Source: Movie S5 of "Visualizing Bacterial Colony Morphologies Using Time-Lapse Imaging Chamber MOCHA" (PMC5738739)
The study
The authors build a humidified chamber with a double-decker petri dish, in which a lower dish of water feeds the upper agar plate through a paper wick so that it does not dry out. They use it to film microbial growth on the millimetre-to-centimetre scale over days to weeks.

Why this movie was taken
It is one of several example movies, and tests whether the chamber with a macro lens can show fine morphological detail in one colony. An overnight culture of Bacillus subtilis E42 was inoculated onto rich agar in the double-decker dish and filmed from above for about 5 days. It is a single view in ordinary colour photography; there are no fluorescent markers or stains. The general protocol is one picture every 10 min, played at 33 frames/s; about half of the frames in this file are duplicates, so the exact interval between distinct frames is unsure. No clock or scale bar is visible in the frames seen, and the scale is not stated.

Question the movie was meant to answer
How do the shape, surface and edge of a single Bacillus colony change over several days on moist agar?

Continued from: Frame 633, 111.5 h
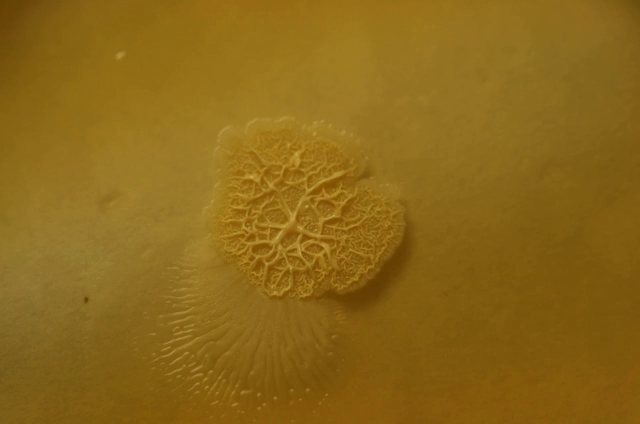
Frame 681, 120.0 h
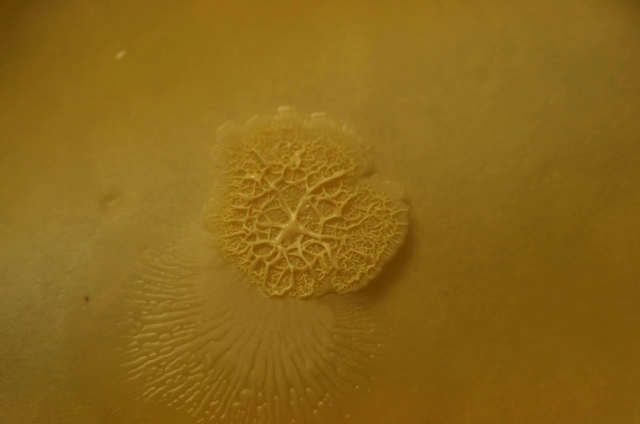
The colony's fan keeps invading fresh agar and is filling in behind its front. On the side away from the lobe, the strands and beads advance by roughly 15 to 20% of the colony's width in 8.5 hours, while the film edge ahead of them slows to well under half its earlier speed, so the fan is closing on it; elsewhere the front leaves the view. The film may be running short of water or surfactant as it widens. New beads lie where agar was bare and stay in place, while those behind them lengthen or join into strands. Closer to the old rim, furrows shallow into a smoother, widening sheet. This repeating order fits scattered cells settling first, then growth and merging closing the gaps, although liquid flow could also level the surface.

Fine strands and beads also spread toward the lobe, past the fan's formerly sharper side and onto agar that the second film had crossed, so spreading is not confined to the original sector.

The compact body barely widens and its main folds persist, but their central junction broadens, probably through continued matrix remodelling. On the lit flank, small beads appear just beyond a few scallops from about 113 h and join them as glinting, blunt projections by about 116 h, the same bead-first order on a smaller scale, still without a comparable fan.

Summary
A *Bacillus* colony converts nutrients from the agar into cells and probably matrix; its form depends on where growth is easy and where the material stiffens. The founding cells grew unseen until about 8 to 10 h, when a thin disc appeared, and thickened into a smooth dome by 14 h. From 16 to 23 h the surface became troughed and grainy, probably as a matrix-bound skin formed. The compact body then nearly doubled in width by 43.8 h, fastest until about 32 h and slowing after that. Creases began at the centre (25 to 32 h), met in a three-armed junction (39.5 h) and linked into a network. From about 55 h, existing folds deepened and cross-linked while a bulging lobe outgrew the slowing rim, then wrinkled itself. Between 71.3 and 120 h the body widened only about a fifth. Thin teeth appeared on one margin from about 83 h, and a faint film spread over the agar ahead of them by 86 to 89 h. Isolated beads appeared inside this film from about 94 h, and strands and beads merged into a broad fan after about 101 h, probably collective spreading through a wet layer followed by growth in place.

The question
The movie answers the descriptive question clearly for this one colony. Shape goes from a near-circular disc (22.9 h) to a scalloped outline (43.8 h), then a lobed body (71.3 h) with a one-sided fan (120 h). Surface goes from smooth to grainy (22.9 h), then to a few central folds (39.5 h), a branched network (43.8 to 71.3 h) and a dense mesh that includes the lobe (120 h). The edge goes from compact to notched to film, strands, beads and blunt projections (120 h). Causes are answered only partly: matrix, motility, surfactin and drying cannot be separated without labels or mutants. Absolute speeds need a scale and a sure frame interval, and the fan's front partly leaves the view.

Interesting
First, a faint film leaves one margin after the body has almost stalled, and beads then appear inside it, brighten without travelling, and are overtaken by strands. Cells probably spread unseen through a surfactin-wetted layer and found microcolonies, as a surfactin zone precedes swarming elsewhere (PMC5296600, PMC4616241). I am confident of the order, unsure what the film is and what carries the cells; a spreading variant is also possible. Test *hag* (flagellin) and *srfAA* (surfactin) mutants; sample film ahead of the beads for cells and surfactin; re-streak and sequence fan cells; rotate and level plates.

Second, the lobe stays finely grained beside an already folded body, then wrinkles about a day later. This suggests that matrix must age and stiffen before buckling; moderately sure. Image *tapA* and *hag* promoter reporters, measure stiffness across the lobe, and repeat with *epsH* or *tasA* mutants at several humidities.

Third, the early three-armed junction keeps its place near the inoculation nick while later folds build around it, even though one arm flattens into a blunt tongue near 82.5 h. The nick may seed a weak line or an area of cell death; fairly unsure, with one colony. Compare nicked and unnicked drops with a dead-cell stain.

